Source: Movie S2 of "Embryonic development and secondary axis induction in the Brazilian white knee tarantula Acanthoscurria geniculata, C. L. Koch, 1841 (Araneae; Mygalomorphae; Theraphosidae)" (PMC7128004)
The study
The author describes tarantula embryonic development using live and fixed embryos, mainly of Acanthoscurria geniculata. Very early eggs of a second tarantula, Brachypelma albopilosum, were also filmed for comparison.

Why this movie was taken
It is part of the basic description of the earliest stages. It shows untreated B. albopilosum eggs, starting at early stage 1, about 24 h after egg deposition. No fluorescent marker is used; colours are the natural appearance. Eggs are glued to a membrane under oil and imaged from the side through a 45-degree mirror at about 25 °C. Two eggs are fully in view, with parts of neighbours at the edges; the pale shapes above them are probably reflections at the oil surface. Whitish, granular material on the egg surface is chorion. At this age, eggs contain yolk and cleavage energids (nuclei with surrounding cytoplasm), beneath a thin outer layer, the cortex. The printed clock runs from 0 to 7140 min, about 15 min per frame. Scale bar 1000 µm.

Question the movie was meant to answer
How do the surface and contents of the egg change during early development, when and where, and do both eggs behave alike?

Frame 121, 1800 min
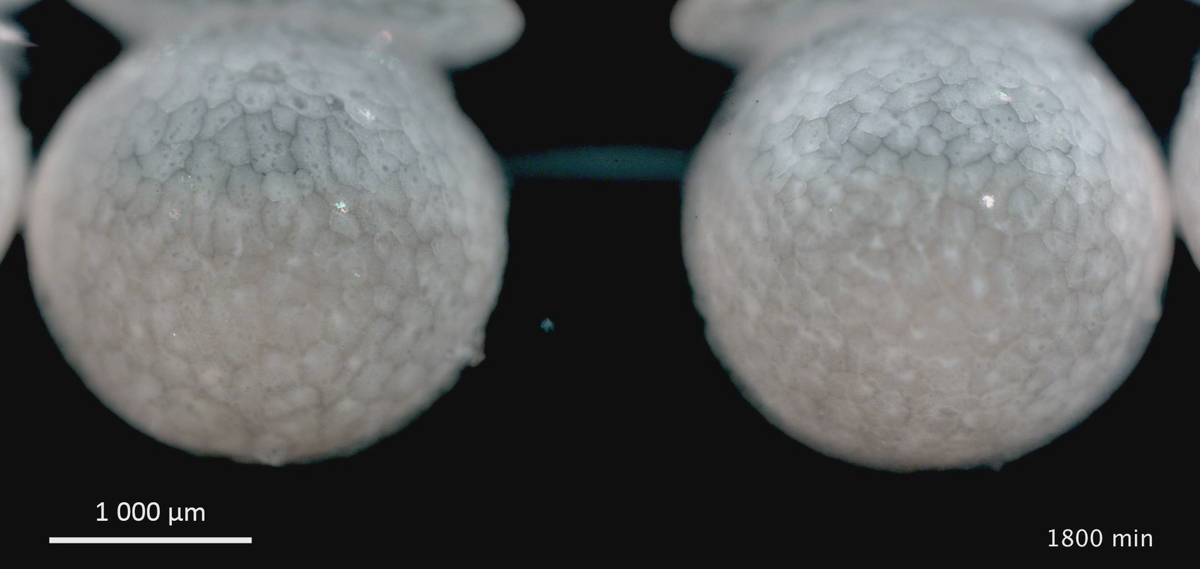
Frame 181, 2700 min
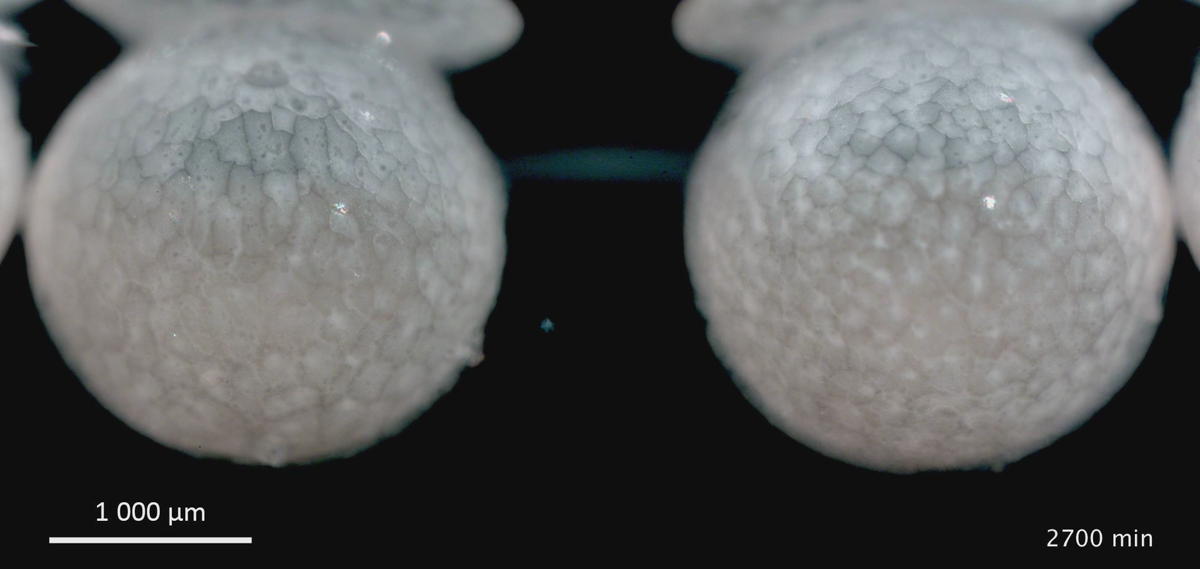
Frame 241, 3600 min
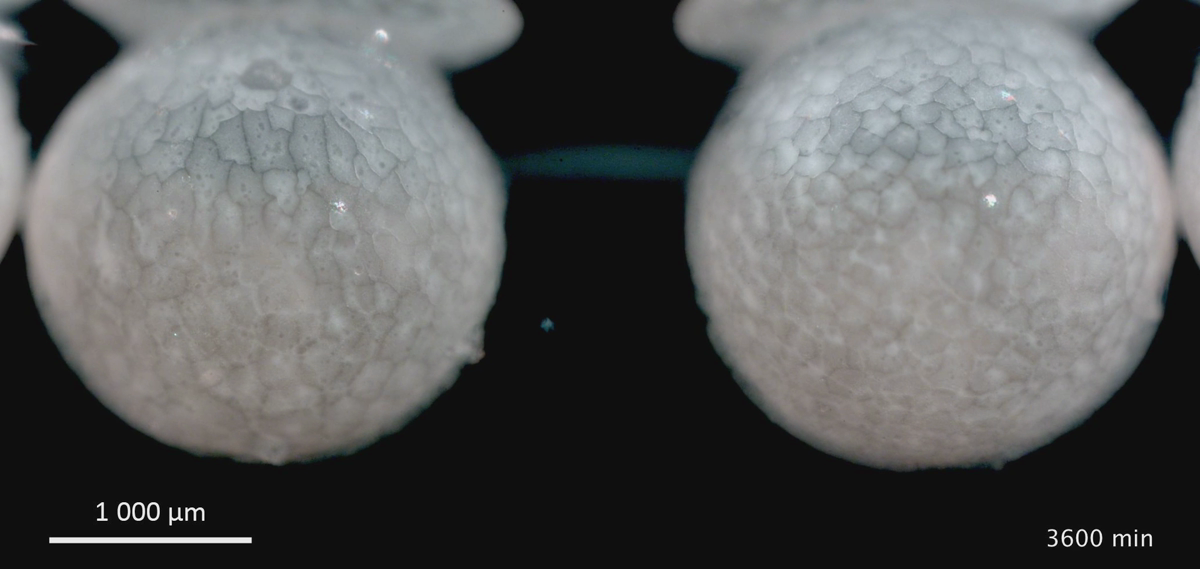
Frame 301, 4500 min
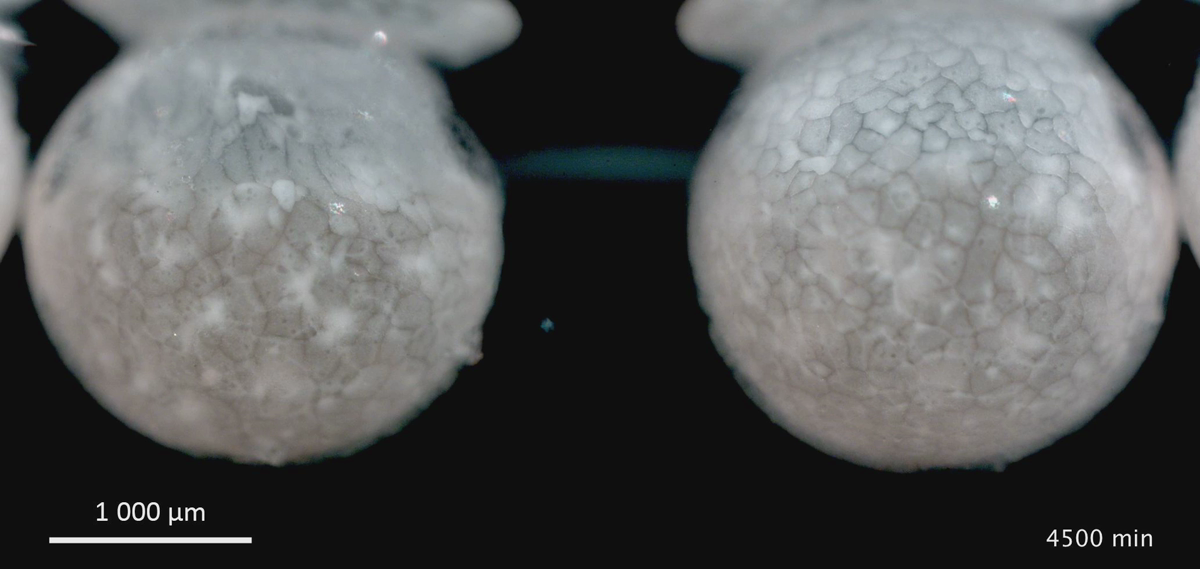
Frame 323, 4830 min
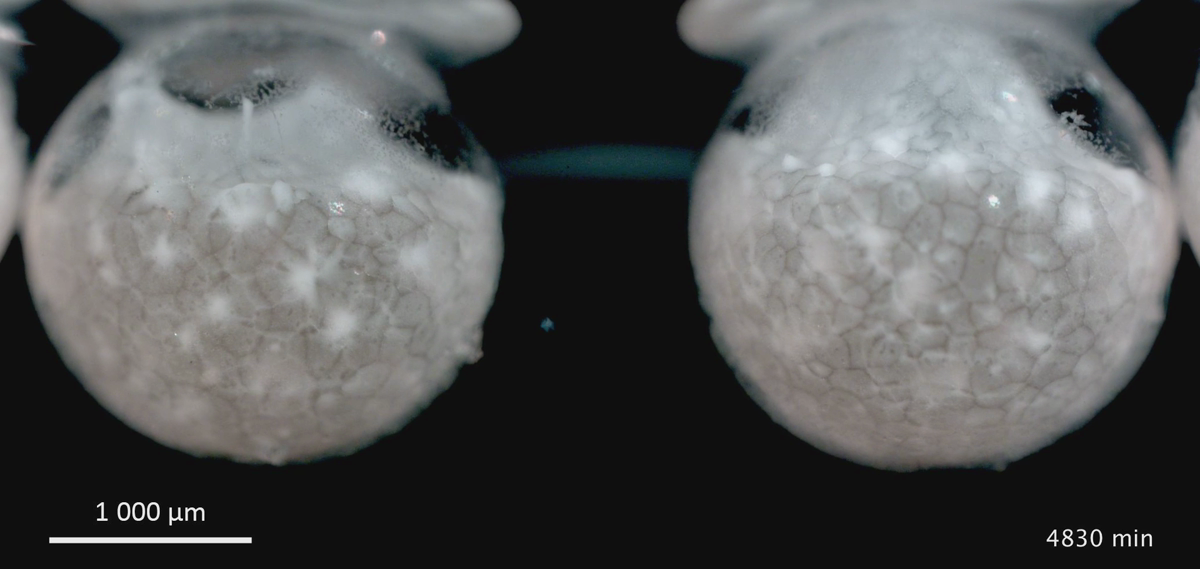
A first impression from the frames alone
A smooth dark oval widens in the cortex long before the contents withdraw from the membrane. Seen: a small dark area near the top becomes a distinct oval by about 2040-2640 min and widens through about 3900-4275 min. It sinks when the upper contents withdraw. General withdrawal starts only at about 4200 min, so the oval precedes it by roughly 2000 min. Inference: it may be the first local detachment from the vitelline membrane, or a thin or fluid-filled part of the cortex, and so may mark where the later gap begins. No matching oval is visible in the right egg, although its top is seen obliquely.

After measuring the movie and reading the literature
Dark oval is probably a hole in the cortex
The dark oval seen in one of two tarantula eggs behaves like a hole in the egg's surface layer, a kind of damage the author reports as common in handled eggs, and nothing measured shows that the egg contents later come away from the membrane starting there.

What cannot be settled comes first: no section or dye test exists for this egg, the top is seen obliquely, and the supplementary figure on this contraction could not be opened.

The reader's oval is real, in 1 of 2 eggs. It is first detected at 840 min, while the cortical fields are still taking shape, and widens to about 1000 px and 320 µm by 4320 min. It thus begins earlier than stated and precedes withdrawal of the contents by about 3400 min.

Enlarged, it has a sharp, scalloped edge made by neighbouring fields. When the cap collapses the opening sinks about 65 px, while two bright specks on the egg surface move by at most 1 px. Fine threads cross it. So it lies in the cortex and not in the membrane or chorion, and a hole is the simplest reading.

Movie S4 shows the same species in transmitted light. Its 1 egg has 4 openings with rounded dark remnants beside them. The central one is absent at first, opens as fields form and is still wide at 3060 min; the other 3 enlarge and then shrink again before contraction. So 1 of 4 matches the oval's lasting growth, and steady widening cannot be called typical. The author says fields are fragile and were regularly damaged by handling. The 2 A. geniculata eggs of Movie S1 show no comparable opening.

Does the oval mark where the later gap begins? Nothing measured shows that it does. New darkening starts at the shoulders of the left egg, from about 4110 and 4230 min, and the right egg, with no visible oval, also opens first at a shoulder at about 4500 min. Two points go the other way: this map cannot see a detachment present before 3600 min, and fields to the right of the oval blur slowly from about 3300 min. Fields below and to the left stay sharp until about 4200-4300 min. By eye, the lower lip clings to the membrane and becomes the white pillar, whose tip stays put while the cortex sinks.

Seen: the oval's growth, its edge and its movement with the sheet. Untested: that handling caused it, and why it widens. The claim covers this one egg, with one close match in S4. The paper reports the kind of damage and its likely cause but not this opening, so what is left as new is small.

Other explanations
(a) First local detachment from the vitelline membrane, marking where the later gap begins (about 7%). Limit first: the darkening-onset map uses 3600-3810 min as baseline, so it cannot detect a detachment already present at the oval, and fields right of the oval lose fine texture slowly from about 3300 min (5.6 to 4.5 by 4170), which could be early loss of contact. Against: fields just below (until about 4200 min) and left (until about 4300 min) keep their texture; new darkening starts at the left and right shoulders (2nd percentile 4110 and 4230 min), the top/back about 4590 min; early values inside the oval box (from 4170 min) follow the moving edge; the right egg, with no visible oval, also opens first at a shoulder, about 4500 min. The bright lower lip of the oval appears by eye to become the white pillar, whose tip stays near x 244-246, y 94-101 from 4575 to 5115 min while the cortex falls, suggesting attachment at the rim.
(b) Intact but thin or fluid-filled field, such as a large vacuole (about 6%). For: rounded outline; other fields carry dark spots. Against: scalloped rim, threads across it.
(c) Chorion or membrane defect, or reflection (about 2%). Against: it moves with the sheet, surface specks do not.

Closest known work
PMC7128004 (opened, the source): same species and stage; damaged cortical fields leave windows. Left as new: only this one opening, its time course and the pillar at its edge.
PMC4982120 (passages opened): Parasteatoda; plasma threads join perinuclear cytoplasm to the periplasm, perivitelline space appears after contraction; no openings in the passages read.
PMC3141654 (passages opened): Cupiennius staging, lobate periplasm and egg contraction; no openings in the passages read.
Five searches gave nothing closer; older German monographs were not reachable.

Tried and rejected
Mean brightness at a fixed oval box: confounded by slow brightness drift. Texture loss as a sign of lost contact: mixed, with fields right of the oval blurring early and those below and left staying sharp. Automatic search for ovals in both eggs merged with field borders and cannot rule out a small opening in the right egg. S4 opening areas depend on the threshold and on dark remnants lying across them, so they are rough. Pillar tracking before 4575 min jumped between objects and is not used. Supplementary PDF not available.

